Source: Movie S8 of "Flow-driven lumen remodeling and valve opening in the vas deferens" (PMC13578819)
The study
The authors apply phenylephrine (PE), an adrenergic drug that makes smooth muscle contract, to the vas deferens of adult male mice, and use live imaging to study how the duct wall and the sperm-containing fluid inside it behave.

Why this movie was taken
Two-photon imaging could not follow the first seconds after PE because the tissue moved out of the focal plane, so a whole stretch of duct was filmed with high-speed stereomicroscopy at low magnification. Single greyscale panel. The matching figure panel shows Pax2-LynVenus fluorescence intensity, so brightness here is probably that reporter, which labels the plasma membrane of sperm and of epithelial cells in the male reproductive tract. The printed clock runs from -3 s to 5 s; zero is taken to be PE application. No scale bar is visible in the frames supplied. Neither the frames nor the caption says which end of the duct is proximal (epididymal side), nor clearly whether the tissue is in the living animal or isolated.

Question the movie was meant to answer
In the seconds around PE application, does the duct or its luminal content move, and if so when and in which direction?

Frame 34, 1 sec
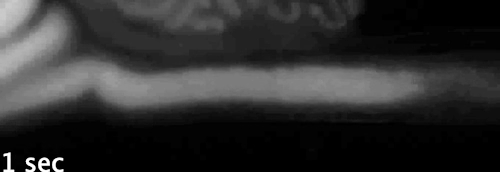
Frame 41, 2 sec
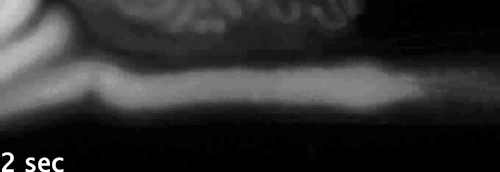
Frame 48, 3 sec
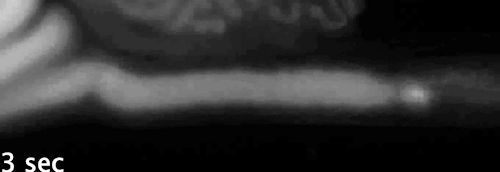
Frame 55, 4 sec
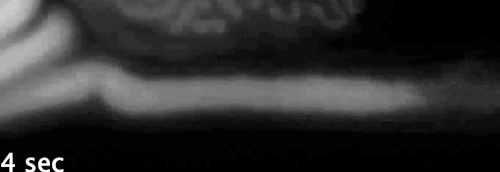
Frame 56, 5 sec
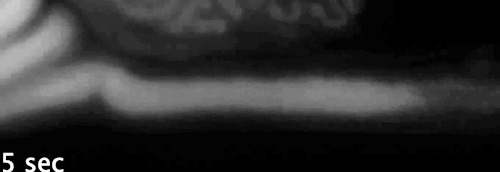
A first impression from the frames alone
Localised swelling, taper and retreat of the column end about 2 to 4 s after application, directed toward the bend. Seen: the blunt end becomes a long taper while the adjacent stretch widens. The wide part moves toward the bend, slips back and collapses, and by frames 46-49 the column end has withdrawn, leaving a gap. The bend, folds and organ barely move, so this is not whole-tissue drift. Inference: a focal circular squeeze where the wide lumen closes could press sperm back toward the bend. If the folds are cauda epididymis, that would be a brief retrograde displacement within seconds of an emission-type stimulus. Against this, the outer outline stays flat and the lost light does not reappear upstream, so a droplet or ripple refracting the view fits at least as well.

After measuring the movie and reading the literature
Apparent backward sperm surge, possibly a liquid artefact
In the one available movie, the glowing sperm column seems to swell, slide backwards and pull back at its far end 2 to 4 seconds after the drug drop, but the column end is soon back in place and an odd bright spot drifts to the edge of the duct, so moving liquid bending the view is somewhat more likely than a true backward push of sperm.

What would settle this cannot be run here: there is no vehicle movie, no submerged or covered duct, and no second fluorescence movie. Everything below rests on one event in one movie (1 of 1).

A drug that contracts smooth muscle was dripped onto a mouse vas deferens to see which way the sperm inside first move. The first reader saw the far end of the bright column swell, taper and withdraw toward the bend. That is in the pixels. The widest point travels 51 px, about 1.3 core widths, toward the bend between frames 35 and 40, slips back and is gone by frame 46, while the regions tracked elsewhere move axially by 0.3 px or less up to frame 44. A gap then opens in the core. One correction: until frame 45 the tip itself stays at x=417-420.

The paper cites this movie for retrograde flow within three seconds, then antegrade flow. I infer that this is the event it means; the panel, Fig. 2E, could not be opened.

Two measurements favour real flow. The lower duct outline stays flat under the swelling, and at frame 40 the light gained in the swelling equals the light lost at the tip.

Others favour an optical cause. In frames 35-37 light appears in the swelling without being lost anywhere nearby. At three of three crest positions the core does not brighten although it widens by 18-19%. The gap leaves no lasting displacement: the axial profile is back by frame 51. In four of four frames (47-50), a notch in the outer outline and a bright spot drift distally at nearly constant spacing. The spot starts on the axis, reaches the upper edge in frames 51-54, and a faint remnant lies above that edge in frame 56. Sperm inside a lumen could not do that, but the last step rests on one faint glow. The pipette appears at frame 21 and the image blurs and shifts until frame 31; liquid glints move after the drop in three of three sister movies.

The spot evidence concerns only frames 46 onward. A real squeeze followed by a passing bubble therefore remains possible. Repeated frames spoil any speed estimate.

My judgement: about 60% refraction by moving surface liquid, 37% some real backward movement, alone or followed by a bubble, and 3% other causes. What is seen is the shape change; its cause is untested. The finding is a caution: this movie alone does not establish early backward flow. A vehicle drop, or the same drug under a coverslip, would decide it.

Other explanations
A. Real retrograde luminal flow with a focal circular squeeze where the lumen closes: about 22%. For: the swelling moves proximally as the tip narrows, light gain and loss balance by f40, the lower outline is flat, the drug contracts this duct within seconds, and the paper reads it so. Against: the tip is fixed, the core does not brighten, light appears before any is lost, and the later spot and notch behave like a surface object.
B. Mixed: real contraction or flow in f35-44, then an unrelated bubble or droplet in f45-56: about 15%. For: points (1)-(3) concern only f46 onward, so they cannot exclude it. Against: points (4) and (5), and the smooth handover at f44-46.
C. Whole-tissue motion or focus: about 1%. Axial motion elsewhere is 0.3 px or less in f35-44.
D. Compression or repeated frames as the cause: about 1%. The shape changes step by step through non-repeated frames.
E. Luminal plug moving distally (the spot as antegrade flow): about 1%. The spot is on the axis in f46-49 but crosses to the upper edge and beyond.

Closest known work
Nearest paper opened: PMC13578819, the source. Same movie and very probably the same event, read as retrograde then antegrade luminal flow. Left as new: only the local shape (swelling plus taper with a fixed tip) and the optical doubt. Its refs 12 and 13 (oil droplets or dye moving proximally in rat and dog vas deferens at electroejaculation) are known to me only through its text, not opened.
PMC3749770 (opened, keyword passages only): vas deferens review; nothing on retrograde luminal flow in the vas was returned; the epididymal end responds more to noradrenaline.
PMC9317764 (search abstract, not opened): a drop's dark annulus is caused by refraction at its meniscus. Same kind of optical effect, different system.
PMC7187339 (search abstract, not opened): motion artefacts in intravital microscopy; abstract does not mention surface liquid.
PMC11377391 (search abstract, not opened): mouse vas contractions; no luminal imaging mentioned.

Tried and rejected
Drift: rejected by regional registration (first attempt, a check, crashed on a library argument).
Out-of-order frames: f41 resembles f38 most among the earlier frames, but a held-frame rhythm every 10 frames explains it equally.
Outer outline as a lens test: mixed. Lower edge flat, upper edge bends.
Texture tracking: the method recovers a synthetic 4 px shift and gives shifts of 0-2 px over consecutive frames f34-40, but correlations are often low and the texture resets at f41, so not used as evidence.
Light budget: mixed. Not conserved in f35-37, balanced at f40.
Automatic spot finder: picked the column edge in f54-56 and a wrong place in f55; those values were dropped and f56 was checked by eye.
Sister movies as controls: cannot show the luminal edge, so no negative is claimed.
Fig. 2 image: unavailable.

